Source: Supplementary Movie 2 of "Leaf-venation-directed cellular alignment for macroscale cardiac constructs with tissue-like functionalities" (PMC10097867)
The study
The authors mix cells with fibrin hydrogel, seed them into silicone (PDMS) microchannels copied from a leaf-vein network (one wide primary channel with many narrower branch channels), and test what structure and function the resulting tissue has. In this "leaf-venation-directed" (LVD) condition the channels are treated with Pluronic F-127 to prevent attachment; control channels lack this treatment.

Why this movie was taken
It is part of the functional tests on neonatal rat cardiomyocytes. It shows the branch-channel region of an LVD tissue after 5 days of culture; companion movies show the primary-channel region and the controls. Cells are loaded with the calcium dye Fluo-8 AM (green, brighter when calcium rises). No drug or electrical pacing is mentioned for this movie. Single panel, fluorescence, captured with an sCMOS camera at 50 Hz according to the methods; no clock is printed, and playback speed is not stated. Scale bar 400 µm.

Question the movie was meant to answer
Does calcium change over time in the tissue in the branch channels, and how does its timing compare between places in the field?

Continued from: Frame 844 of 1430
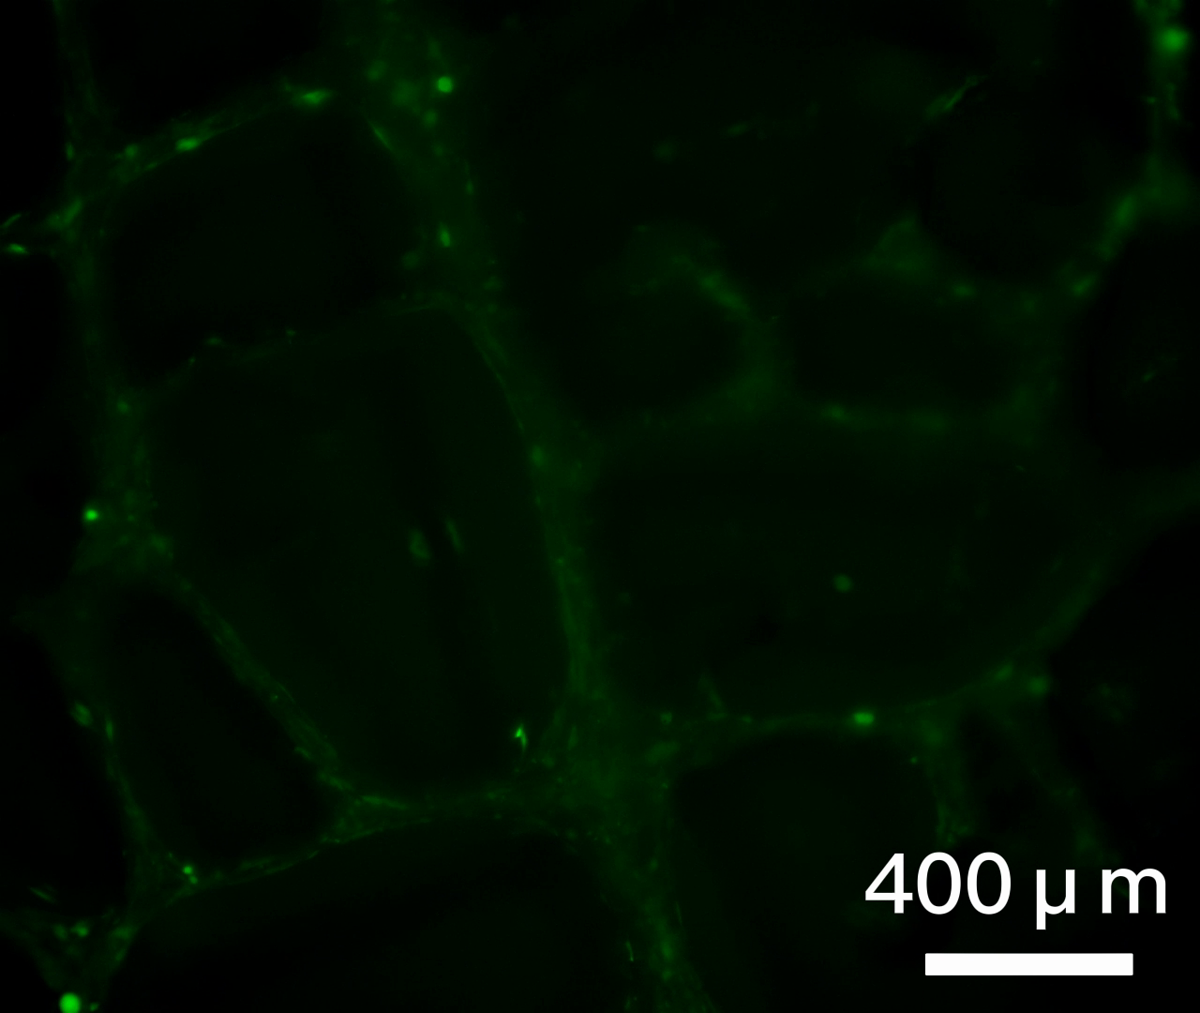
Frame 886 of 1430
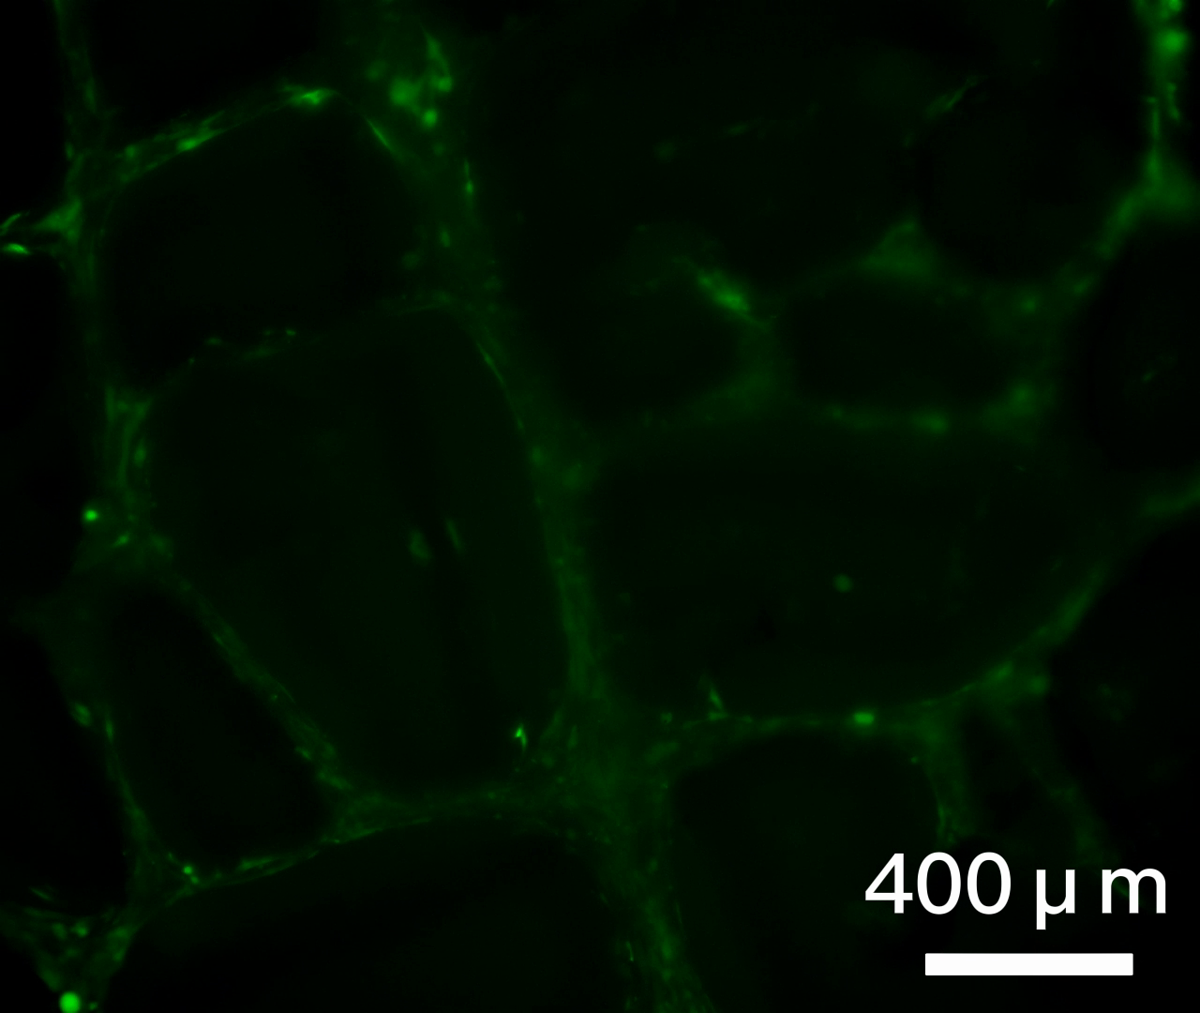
The cardiomyocytes end the pause with a sixth network-wide beat, 30 images after the fifth's peak and the longest interval so far. This supports irregular automaticity. In the first image of the rise, the junction at the foot of the left strand is already essentially full, with the trunk at about 80%, the small loop at 60–75% and the far-right strand at only 57%; all are at peak one image later. The wave again runs from left to right, beginning nearer the foot of the left strand, as in the fifth beat.

Four images after the peak the trunk is close to rest, while the left and far-right strands keep about a third of their rise and the loop's far corner nearly half. Regional recovery differences thus persist even after a long rest, making incomplete recovery from an early beat an unlikely cause.

The pointed cell on the lower strand follows the beat, and the isolated round cell stays flat. Local rises in the loop preceded this beat, but the loop is among the last regions to be activated, so they did not start it. Upper-junction cells rise with the beat and clear more slowly than the trunk.

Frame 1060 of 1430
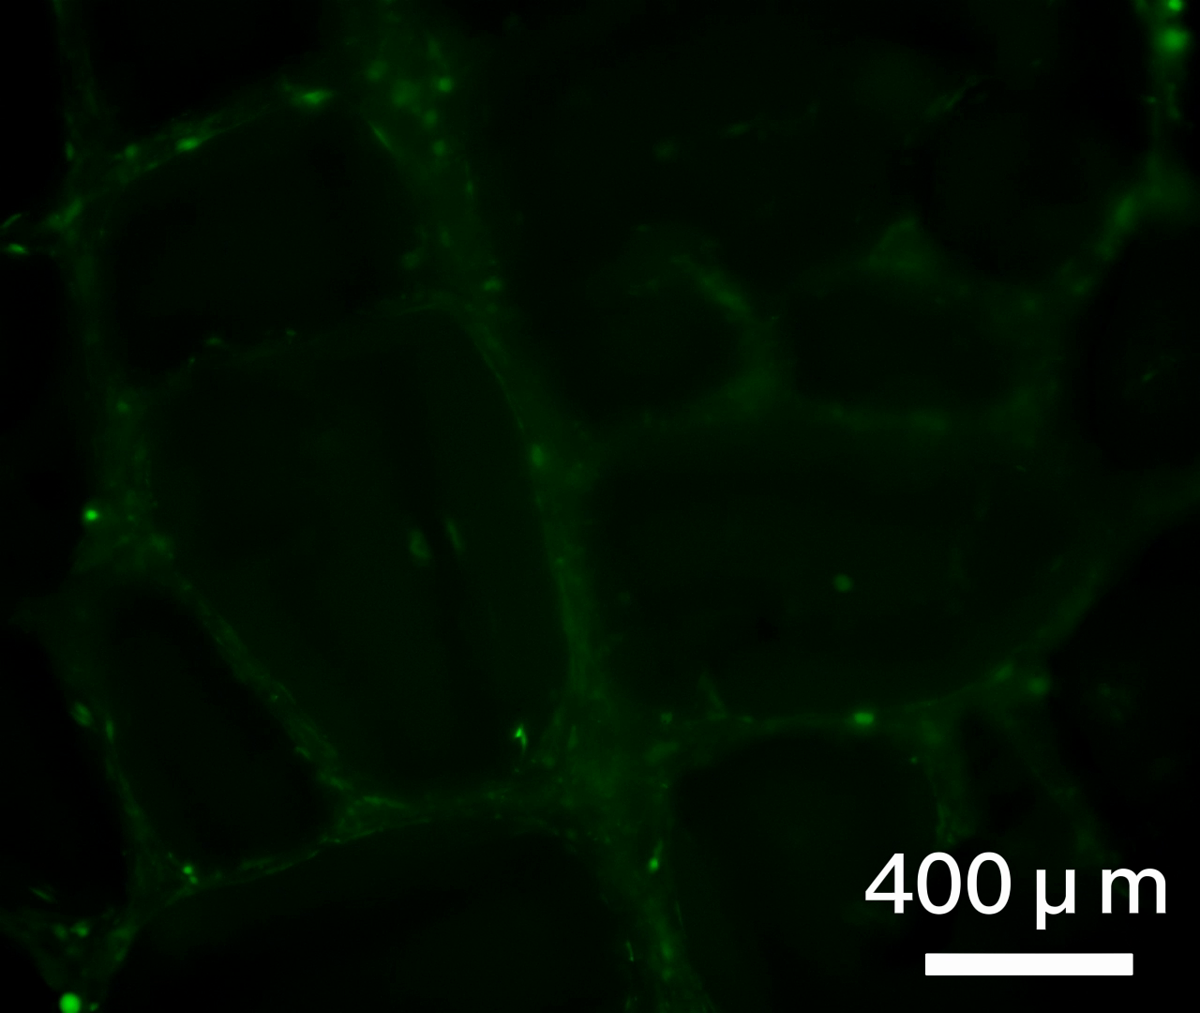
The cardiomyocytes finish clearing the sixth beat's calcium and rest in another long diastole. Fluo-8 falls around the small loop, far-right strand and left strand mostly within the first eight images, then hardly changes, while the pointed cell on the lower strand dims with them and the isolated round cell stays flat. No seventh shared transient appears by 28 images after the sixth peak, so this pause already nearly matches the longest interval; two slow cycles in a row could mean the pacemaker cells are now depolarizing more slowly, though six beats are too few to show a trend.

The bright loop cells fade and stay dim, so the local rises seen there late in the previous pause are not a regular feature of long diastole. Elsewhere a compact cell in the lower trunk brightens midway and persists, and at the upper junction elongated cells fade as a rounder one flashes. The elongated cell above the loop also dims, so its earlier raised calcium was reversible. None of these local signals recruits the network.

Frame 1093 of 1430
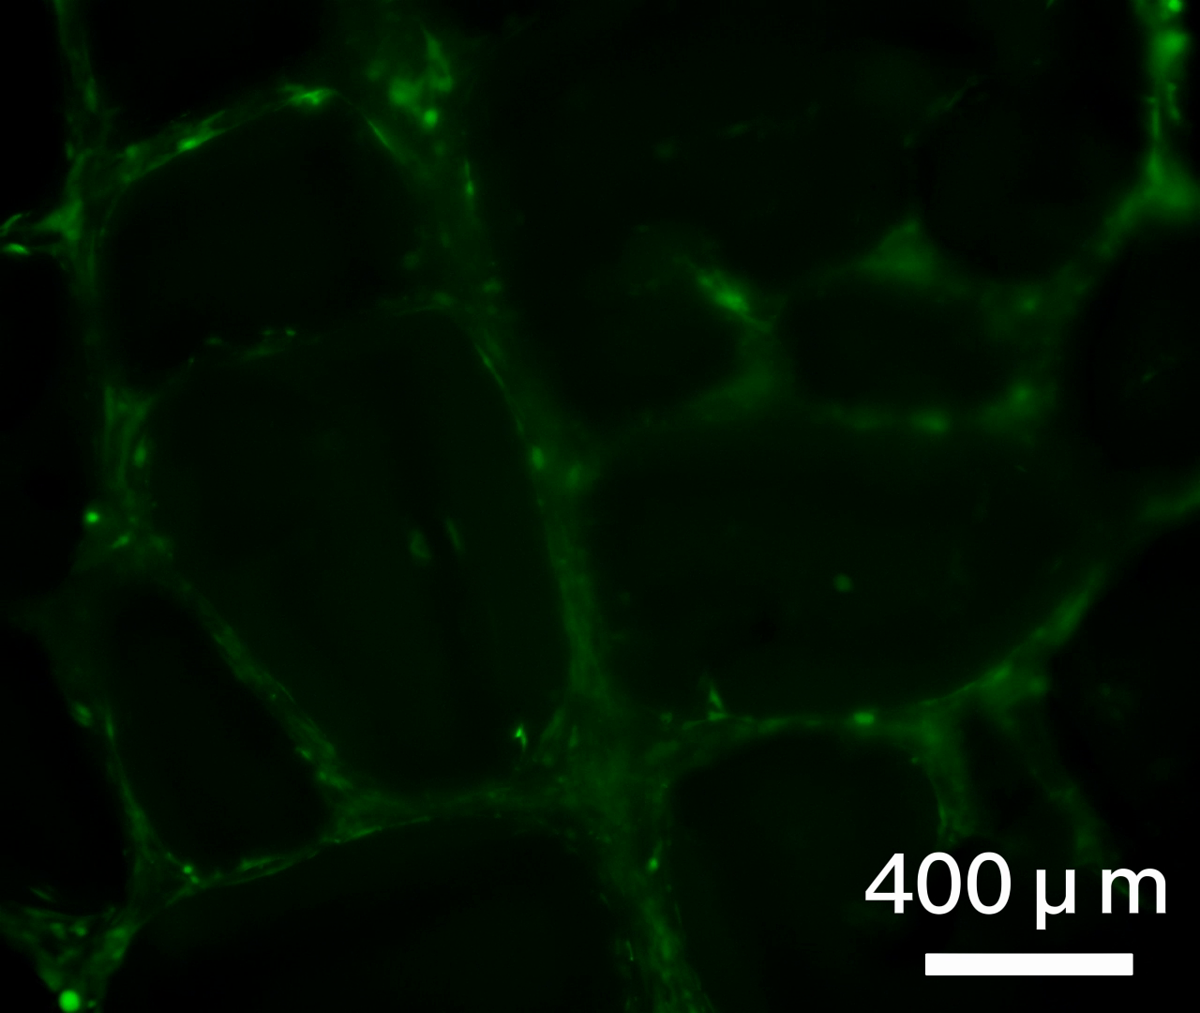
The cardiomyocytes fire a seventh network-wide beat, 30 images after the sixth's peak. Two equal long intervals suggest that the rhythm is currently slow and steadier, though that is too few to call a trend. In the first image of the rise, the junction at the foot of the left strand reaches over 40% of its amplitude, the upper left strand and lower trunk about 30%, the mid trunk 23%, the small loop 9–16% and the far-right strand 6%, and every branch is near full in the next image. This is the left-to-right order of the first, fifth and sixth beats. A slower calcium rise alone would not readily leave the far right almost at rest when the left is nearly halfway up, so conduction is the better explanation.

Three images after the peak, the trunk has lost much of its signal while the left and far-right strands stay raised; the isolated round cell remains flat.

Elongated and rounder upper-junction cells rise with the beat and are still bright as the trunk falls. Having done so on every beat so far, they are probably coupled to the network but slow to clear calcium.

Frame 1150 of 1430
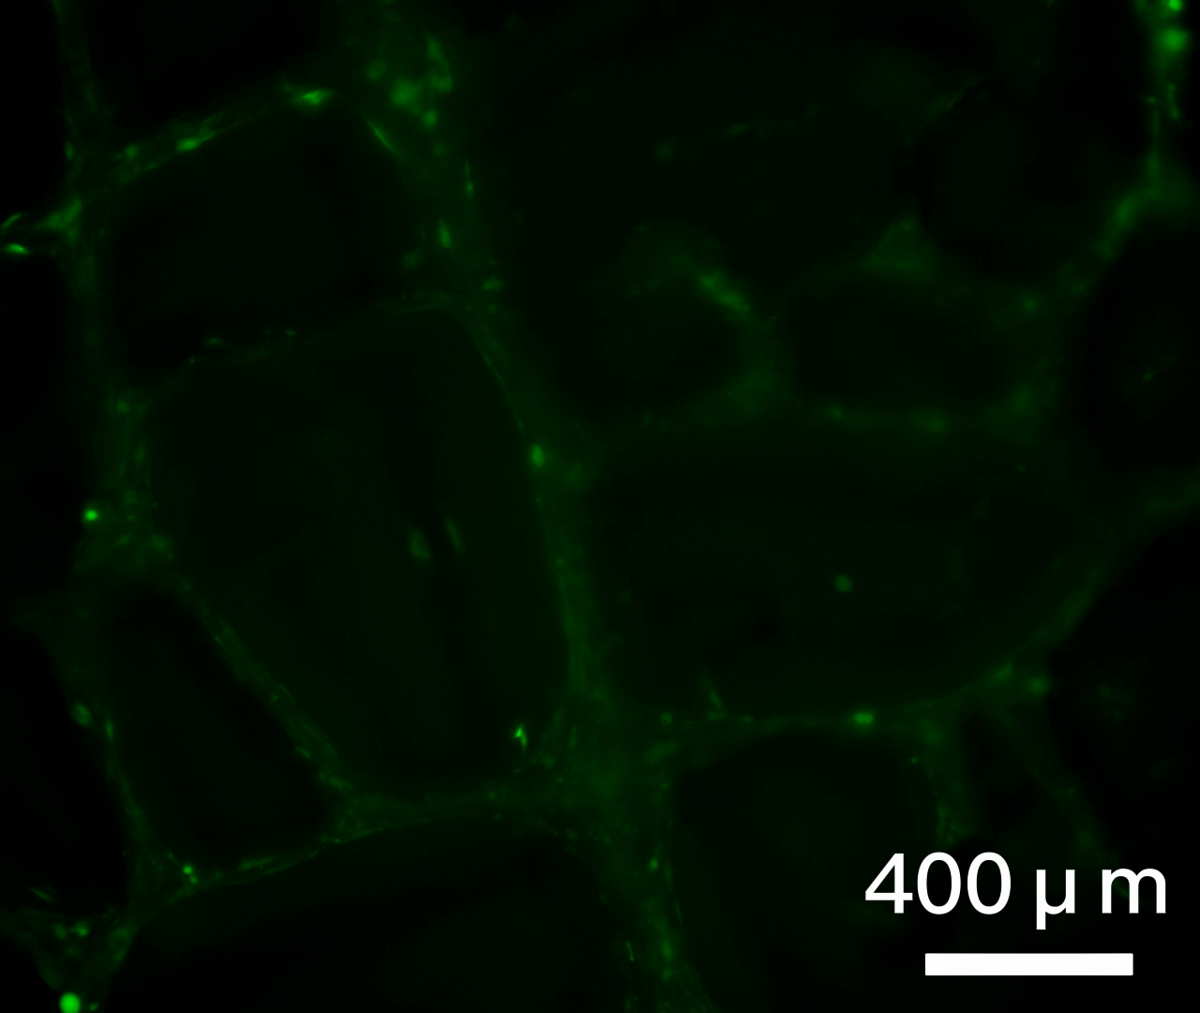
The cardiomyocytes finish most of the clearance after the seventh beat and settle back toward diastole. Fluo-8 in the small loop, far-right strand and lower-right arc falls mainly over the first few images, then declines only slightly. The left strand dims too, while the trunk, already nearer rest, changes less. The pointed cell on the lower strand fades with the network, and the isolated round cell stays flat. The network keeps dimming past the sixth image after the peak, so no early beat like the fourth occurs, and none follows by 11 images.

At the upper junction, the elongated and rounder cells dim gradually and remain raised after the trunk has levelled off, as expected of beating cells that clear calcium slowly. A cell lower in the upper trunk instead brightens by the end as the tissue relaxes, and one of the two mid-trunk cells fades while its neighbour stays raised, so local signalling continues without recruiting the strands.

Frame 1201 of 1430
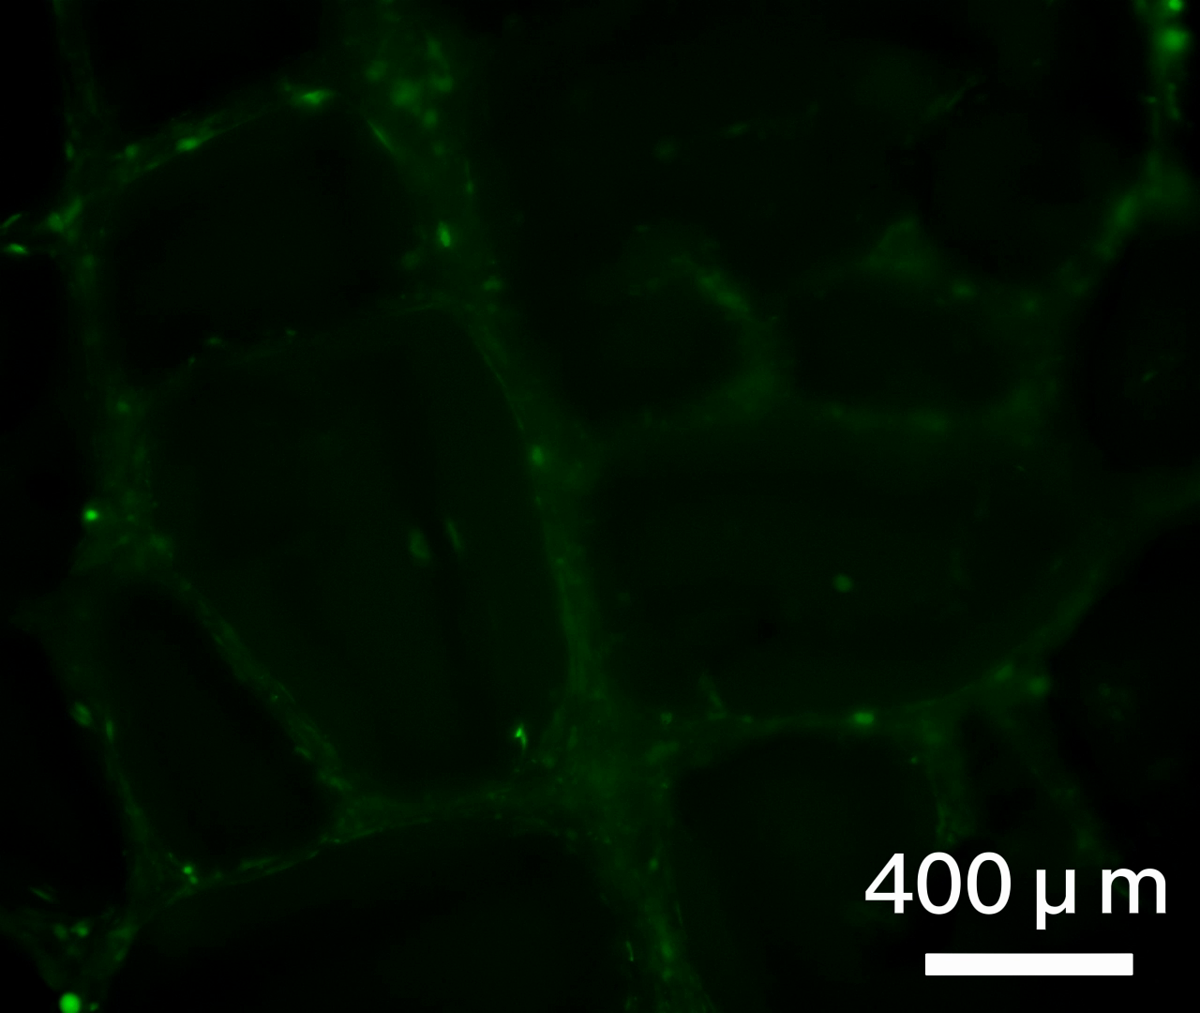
The cardiomyocytes remain in diastole, with SERCA and the sodium-calcium exchanger probably removing only the last of the seventh beat's calcium. Fluo-8 drifts down slightly around the small loop, and the trunk hardly changes. No eighth shared transient appears by 18 images after the seventh peak, which is no longer than the ordinary 19–30 image intervals, so this quiet period does not yet tell us whether the rhythm is slowing.

At the upper junction, the elongated and rounder cells all dim slowly together, continuing their long clearance. The upper-trunk cell that had begun to brighten rises further and then holds, so its calcium stays high longer than the beat in the tissue around it. Late on, one cell on the loop's upper strand brightens while its neighbours stay at rest. Similar local rises there preceded the first and sixth beats but not others, and those beats swept in from the left, so a triggering role is unlikely.

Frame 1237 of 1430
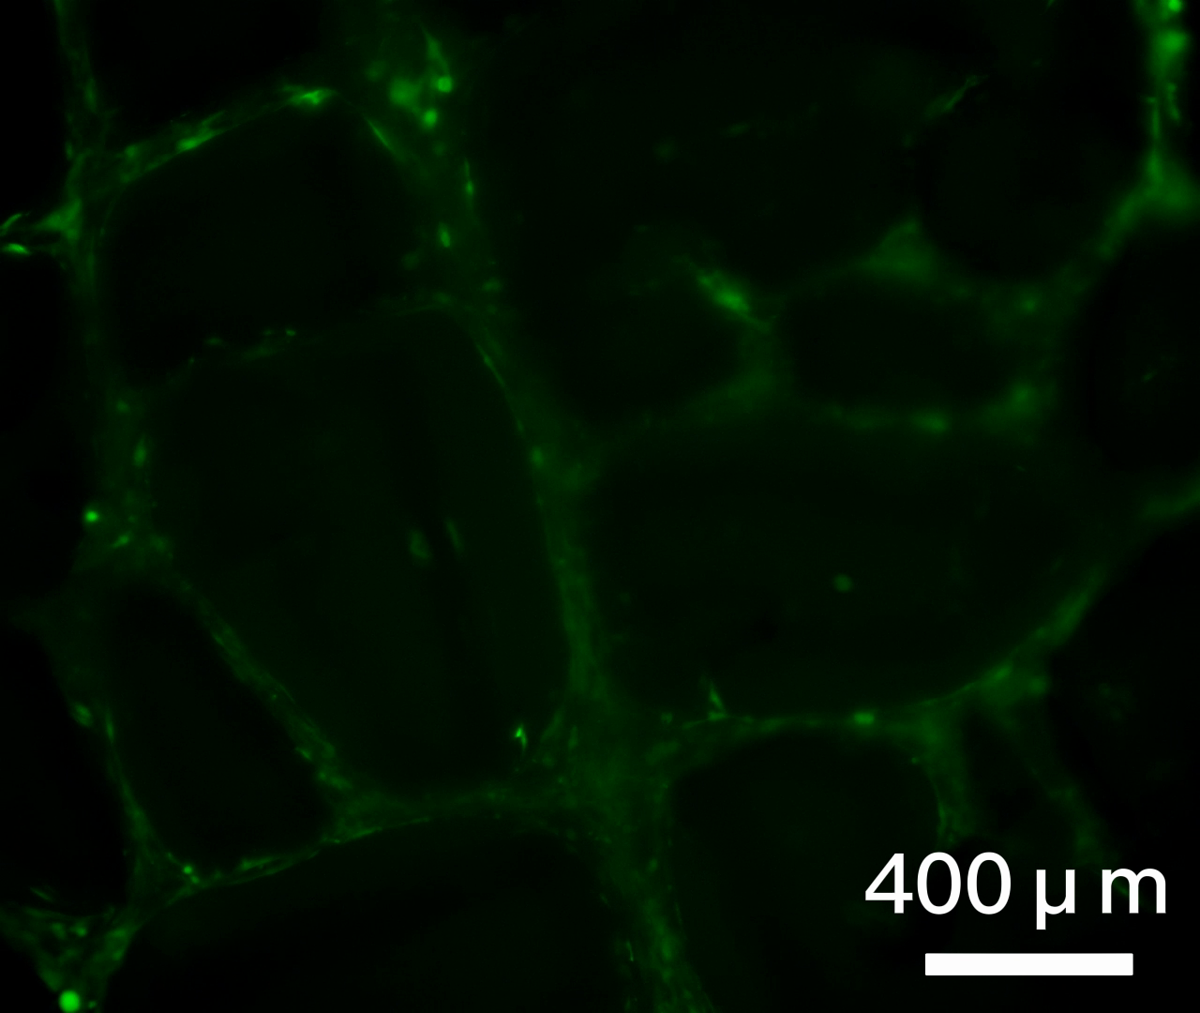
The cardiomyocytes fire an eighth network-wide beat, 20 images after the seventh's peak, so the slow 30-image rhythm I suggested did not last and irregular automaticity fits better. In the first image of the rise the upper junction and lower trunk are nearly full and the left side is at 80–90%, while the small loop is at 58–74% and the far-right strand at about 55%; one image later all are at peak. The upper junction is again ahead of the foot of the left strand, closer to the second to fourth beats than to the seventh, so the route of entry has probably shifted back. The loop trails, so the loop cell that brightened beforehand did not start this beat. Within three images of the peak the trunk loses most of its signal, while the left and far-right strands keep 40–50%, the same regional recovery as before. The pointed cell follows; the isolated round cell stays flat.

Upper-junction cells rise with the beat and stay bright as the trunk falls; one round cell adds a second, separate rise on top. The elongated cell above the loop starts a slow rise just after the upstroke, as it did after the fifth beat, so it may respond to some beats with a delay, or the match may be chance.

